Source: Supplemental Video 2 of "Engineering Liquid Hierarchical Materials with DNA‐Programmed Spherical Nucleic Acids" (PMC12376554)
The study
The authors attach nucleic acids to gold nanoparticles to make spherical nucleic acids (SNAs), and use branched DNA with self-complementary sticky ends to assemble micrometre-scale droplets from SNAs or from DNA alone. They compare the physical behaviour of the two kinds.

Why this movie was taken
It is one of a set of photobleaching (FRAP) experiments. This one shows all-DNA droplets, built from four-branched DNA without gold nanoparticles; companion movies show droplets containing 5 nm or 10 nm gold nanoparticles. No cells are present. Red is Cy3, a fluorescent dye attached to the DNA, imaged by confocal laser scanning microscopy. A laser was used to bleach part of one droplet, and the white box marks that droplet. Other droplets lie outside the box. It is a single panel, with a clock in minutes at top left running from 0 to 5 min; the interval between images is not stated. Scale bar at bottom right, 10 µm.

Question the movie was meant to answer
Does the fluorescence in the bleached part of the droplet change over time, and if so how quickly and how completely?

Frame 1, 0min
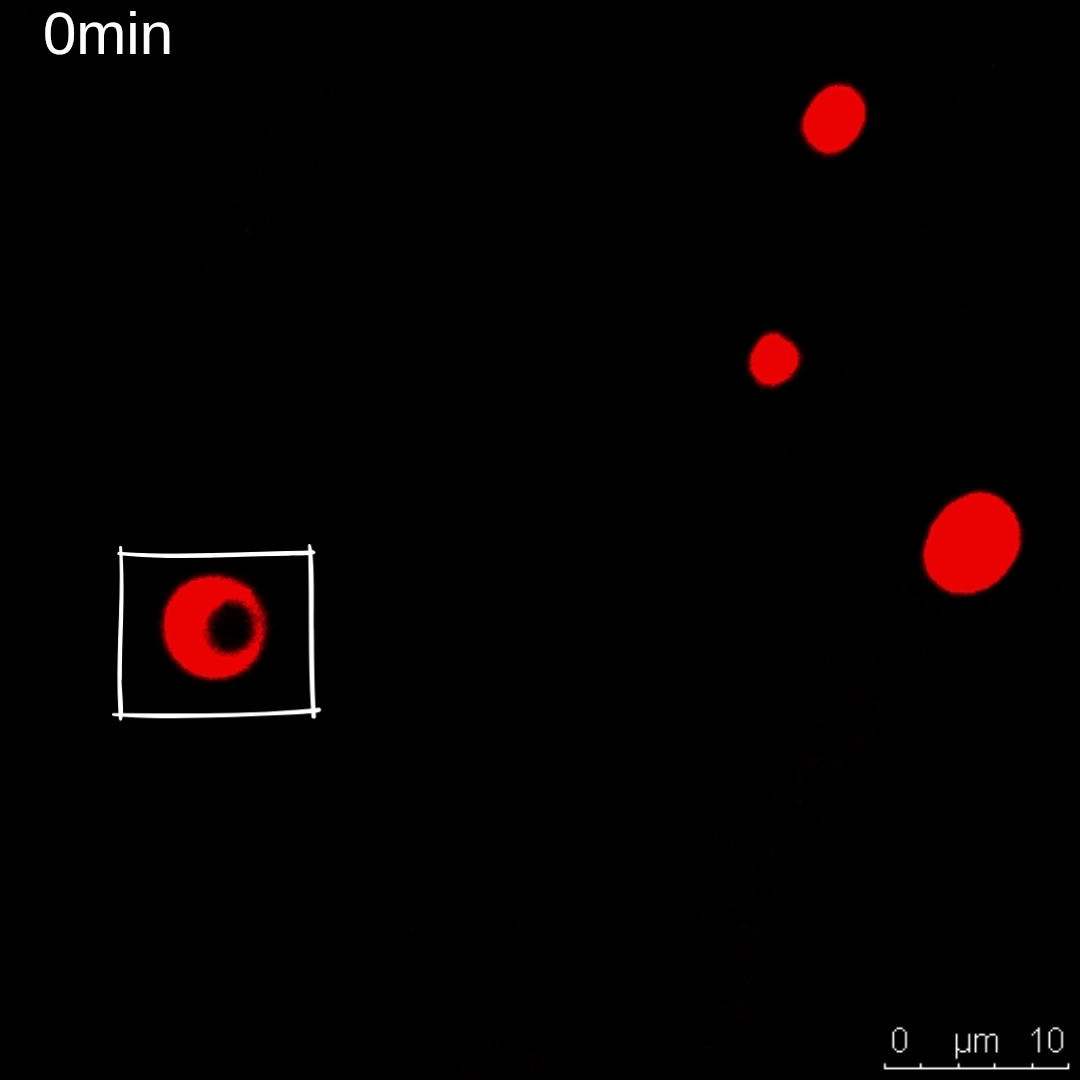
Each droplet is a condensate of four-armed DNA junctions whose self-complementary sticky ends pair with arms of neighbouring junctions. Every junction can hold up to four partners, so together they form a percolated network that separates from the surrounding solution. Individual sticky-end bonds are short. In similar DNA nanostar systems they break and re-form, letting junctions swap partners so the material flows as a viscous liquid; if the bonds rarely open, it behaves as a gel. The bleach tests which applies here. It destroys Cy3 without removing the DNA, so signal can return only if labelled strands move in, mostly from the rest of the droplet, as bleached ones move out.

The network has just been bleached. A nearly signal-free disc about 2.5–3 µm wide sits off-centre in a droplet about 5.5 µm across, leaving a large reservoir of intact Cy3-DNA on one side and a thin, partly dimmed rim on the other. The disc's edge is still fairly sharp, so little mixing has occurred yet. The droplet's round outline suggests surface tension shaped it, though three unbleached neighbours are slightly oval. The solution between droplets is dark, so most labelled DNA is condensed. The intact regions look saturated, which could hide modest depletion of the reservoir.

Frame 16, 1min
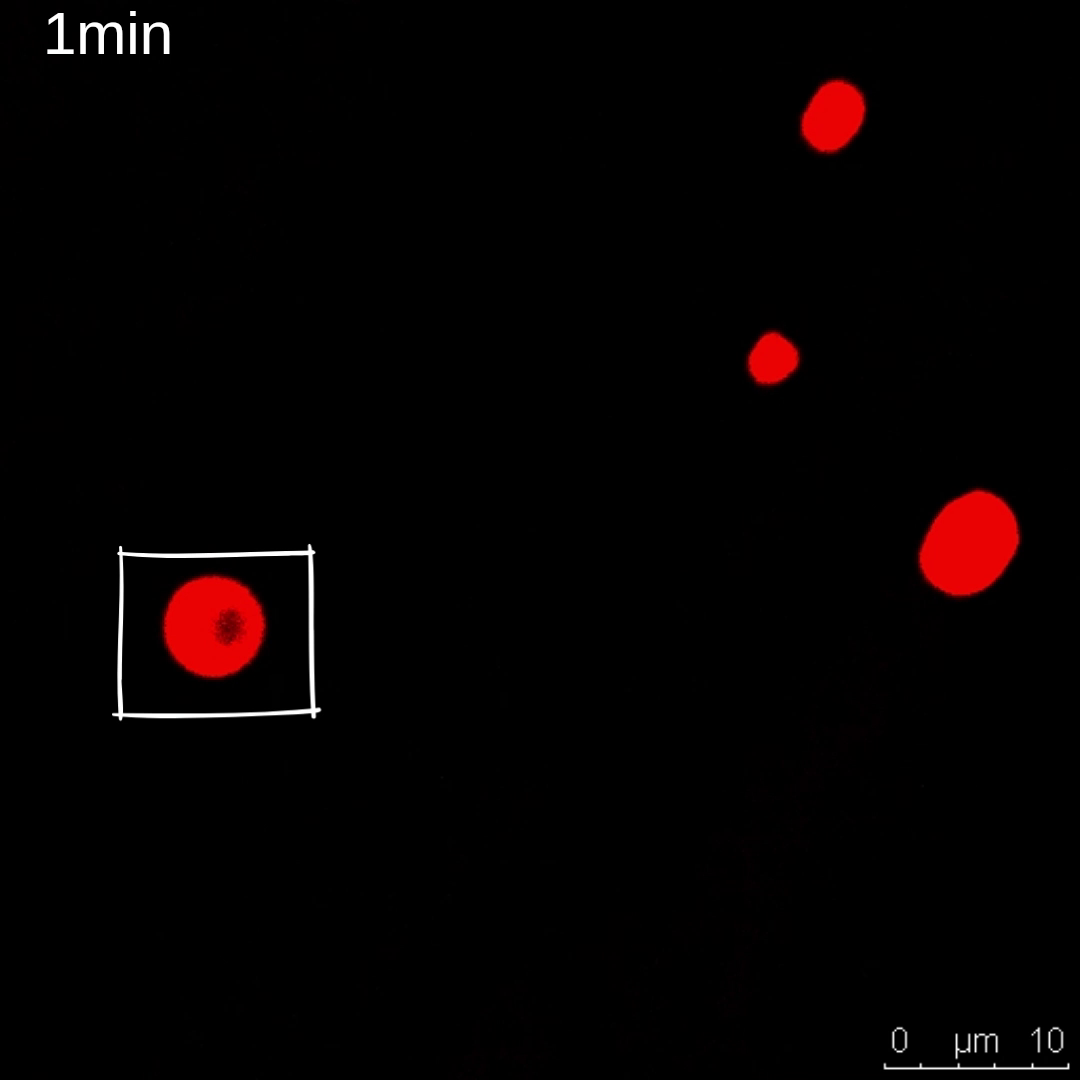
Labelled DNA junctions are moving into the bleached zone, so the network is rearranging internally and is not locked as a permanent gel. The nearly signal-free disc has shrunk within about a minute to a patch about 1.5 by 2 µm, and even its centre has regained nearly half of the displayed maximum. The flat-bottomed disc has become a bowl that is deepest at its centre, and this outside-in filling fits diffusion. Uniform reactivation of Cy3 in place would more likely brighten the whole disc together. Sticky-end bonds are therefore probably opening and re-forming, letting junctions swap partners while the network as a whole holds together: the outline stays round and within a few per cent of its width.

Filling this distance in about a minute suggests a diffusion coefficient of several thousandths of a µm²/s, far slower than free DNA of this size in water, as expected if bonds hold each junction back. The thin rim has also regained signal, probably from neighbouring regions, including above and below this plane. Saturation makes the patch look smaller than the true deficit.

Two of the three unbleached neighbours, the larger ones, look slightly more elongated than at 0 min, so the field is not perfectly static.

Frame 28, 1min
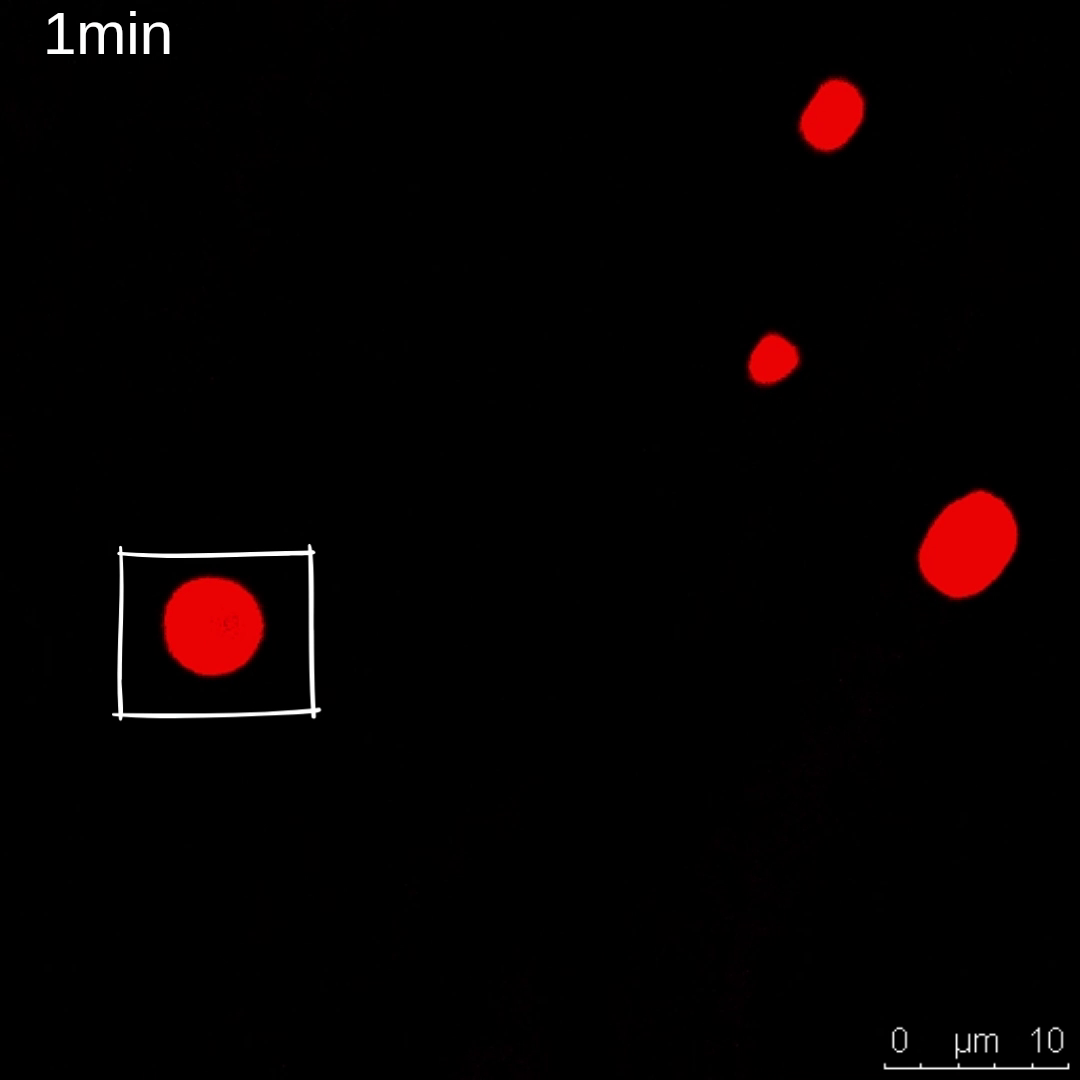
Labelled DNA junctions have now spread through almost all of the bleached zone, so much of the network there can exchange. The dark patch has faded to faint speckles about 1 µm across, lying where its centre was. They have not drifted, which argues against bulk flow or droplet rotation. Their place also limits the speed: with the reservoir mainly on one side, fast mixing would have pushed the dimmest point toward the thin rim, so exchange is still slow enough for the bleach centre to be among the last places filled. A large fraction of permanently bonded junctions would have left a persistent dark patch.

The clock still reads 1 min, so this probably took less than two minutes from the bleach. The centre's rise from about half to nearly all of the displayed maximum fits a diffusion coefficient near 0.005 µm²/s. The bleached droplet keeps its round outline and nearly its size, as expected if junctions swap partners without the network coming apart.

Recovery may be less complete than it looks. Bleached strands probably remain, diluted through the droplet, and saturation would hide the lower overall signal. The smallest neighbour has become visibly more oval, so internal mixing here does not show how whole droplets relax; contact with the glass might shape them.

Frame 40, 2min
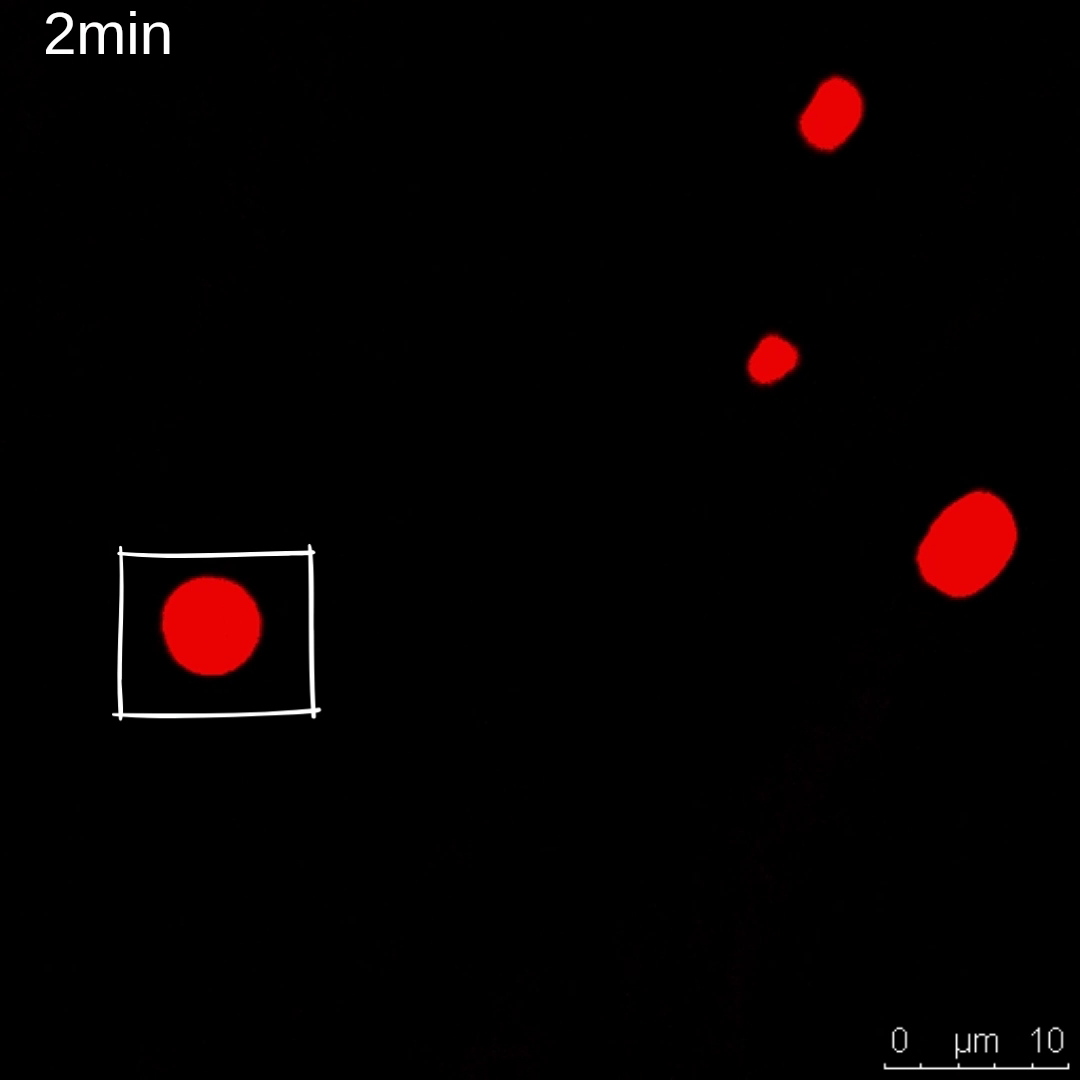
Labelled junctions have now filled the last of the bleached zone enough to hide it: the faint speckles at its centre are gone, and no dark patch remains partway through the 2 min reading. No region of the network therefore shows itself to be locked. Sticky-end bonds probably open often enough for junctions to cross 1–2 µm within roughly two and a half minutes, while enough stay paired at any moment to keep the droplet's round outline and nearly its size.

Recovery looks complete, but the saturated signal sets only a lower limit. If the laser bleached through the droplet's full depth, it destroyed perhaps a quarter to a third of the Cy3. Even perfect mixing would then leave the whole droplet dimmer, because the dark solution offers little fresh label. With a diffusion coefficient near 0.005 µm²/s, evening out across the whole droplet has a time constant of about six to seven minutes, so a gradient toward the bleached side probably persists unseen.

The smallest neighbour's section is a little smaller and more elongated than one image earlier. A shift of the focal plane is a likely reason.

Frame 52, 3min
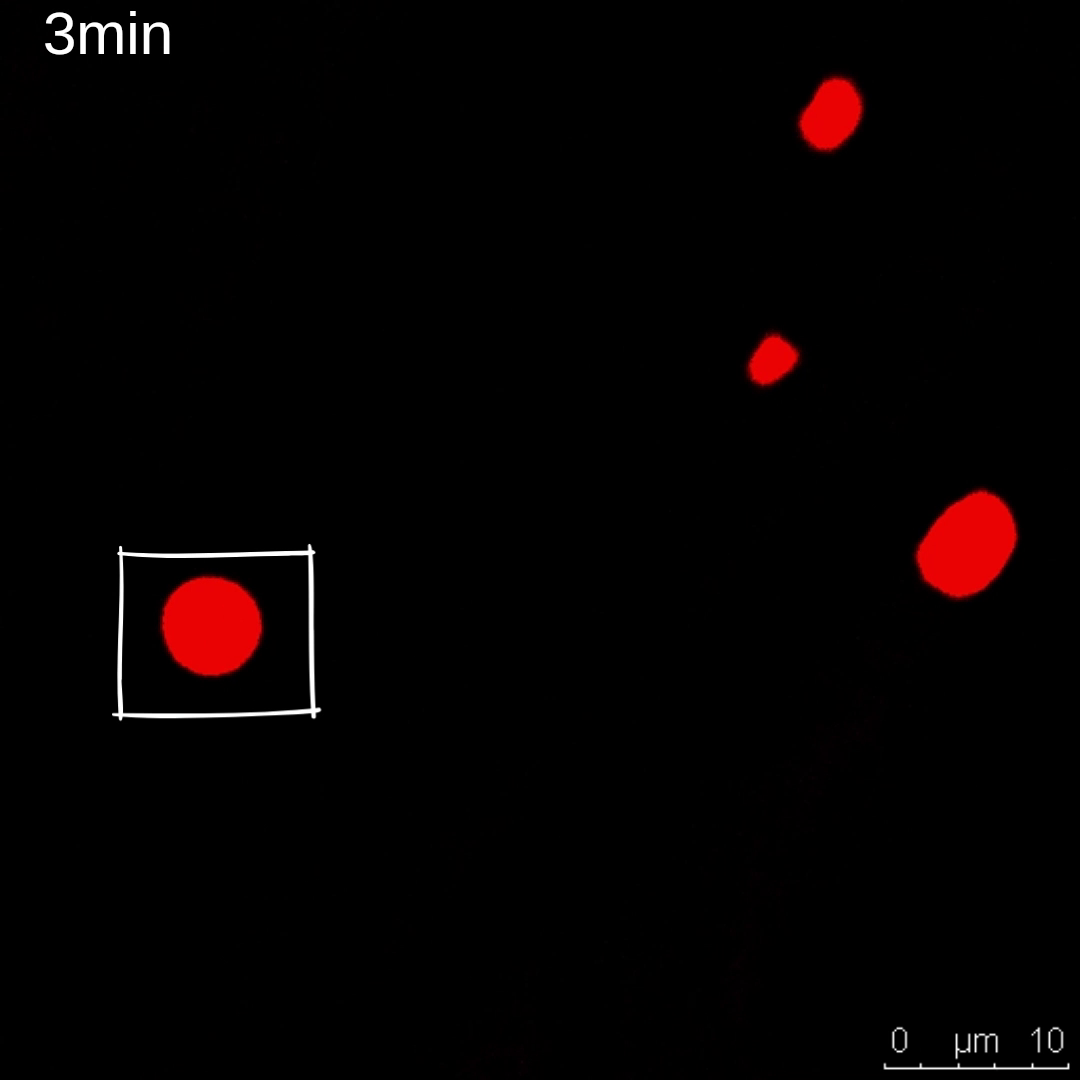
The bleached droplet did not visibly change between 2 and 3 min. Its network stays evenly filled, with no dark patch returning, and it keeps its size and round outline. Junctions are probably still swapping partners, but with the signal saturated that exchange leaves no visible trace. Any remaining gradient toward the bleached side could still be evening out unseen.

The neighbours add some information. The smallest is about 2.5 µm across, similar to the original bleached disc, and it is becoming more elongated as its section shrinks by about 5%. If its junctions move as fast as those in the bleached droplet, many have had time to cross it, so partner exchange has not rounded it. Adhesion to the glass could hold its shape, and a stiffer network is also possible. Its shrinkage need not be loss of DNA: the upper neighbour also loses a little section, none of the droplets grows, and the smallest one's edge is becoming slightly more blurred, all of which a slowly drifting focal plane would produce.

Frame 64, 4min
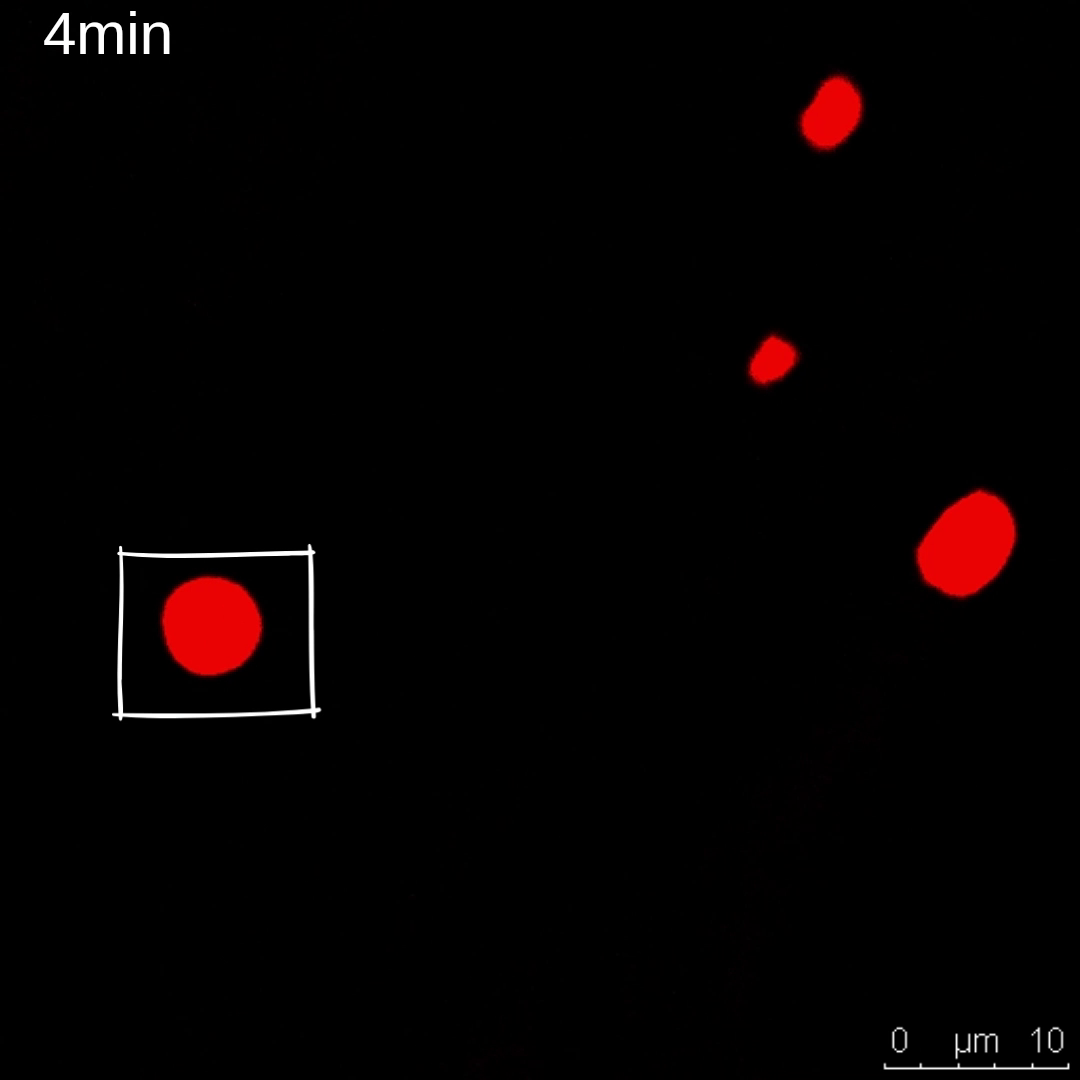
The bleached droplet did not visibly change between 3 and 4 min. Its network stays evenly filled, and the small differences along its edge are no larger than image-to-image flicker. Visible recovery was therefore over partway through the 2 min reading and has held since, with no slower phase that these saturated images can resolve.

Junctions are probably still trading partners, steadily blending bleached and labelled strands. With a diffusion coefficient near 0.005 µm²/s, an imbalance across the whole droplet fades over several minutes, so a hidden gradient probably remains, though the saturated signal cannot show it.

The smallest neighbour's section shrinks by a further 8% and the upper one's by about 4%, both becoming slightly more elongated with softer edges. The largest loses under 2%. Losses that are greatest in the smallest droplets would suit dissolution or ripening, but the softening edges and the absence of any growing droplet make focal drift at least as likely. Exchange of junctions still brings no visible rounding.

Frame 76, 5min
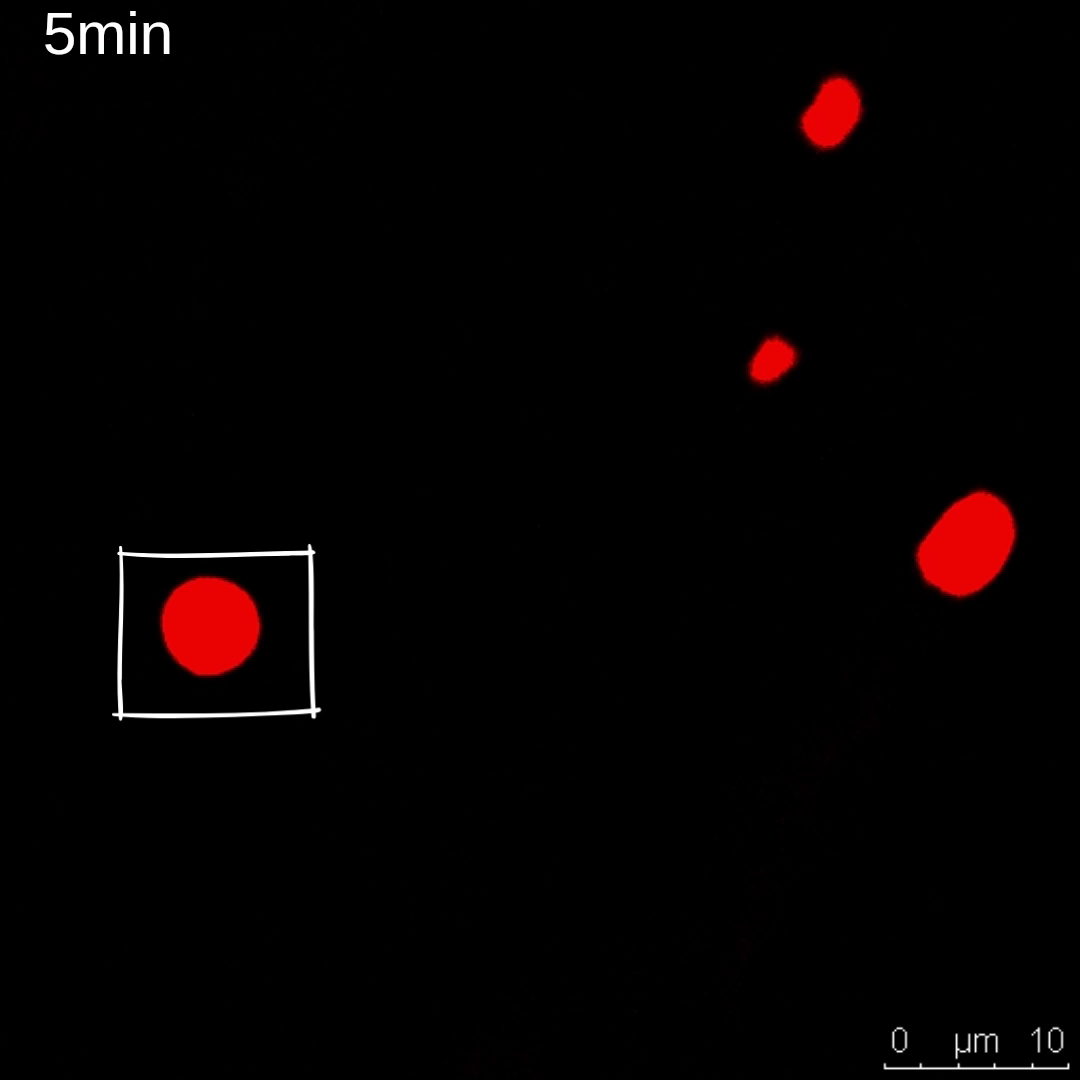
The bleached droplet did not visibly change between 4 and 5 min. Its DNA network stays evenly filled to the edge, and the slight shift in its outline is close to image-to-image flicker. To the movie's question, the bleached part fills visibly within about two and a half minutes, with no deficit reappearing in the images that follow. A large share of the junctions there are therefore mobile, probably because sticky-end bonds keep opening and re-pairing, so the all-DNA droplet behaves internally as a slow, viscous liquid.

The rate and completeness remain uncertain. Saturation makes a region look full before its labelled DNA has evened out; the displayed maximum may correspond to only about half of the original signal. A sizeable immobile fraction could therefore be hidden.

The neighbours still have not rounded. The smallest and the upper one continue to lose section, by 5–7% in this minute, with softening edges, while the surrounding solution stays dark. Whether this is focal drift or a real loss of DNA cannot be told from one plane, and whether adhesion or a stiffer network keeps the neighbours from rounding remains open.

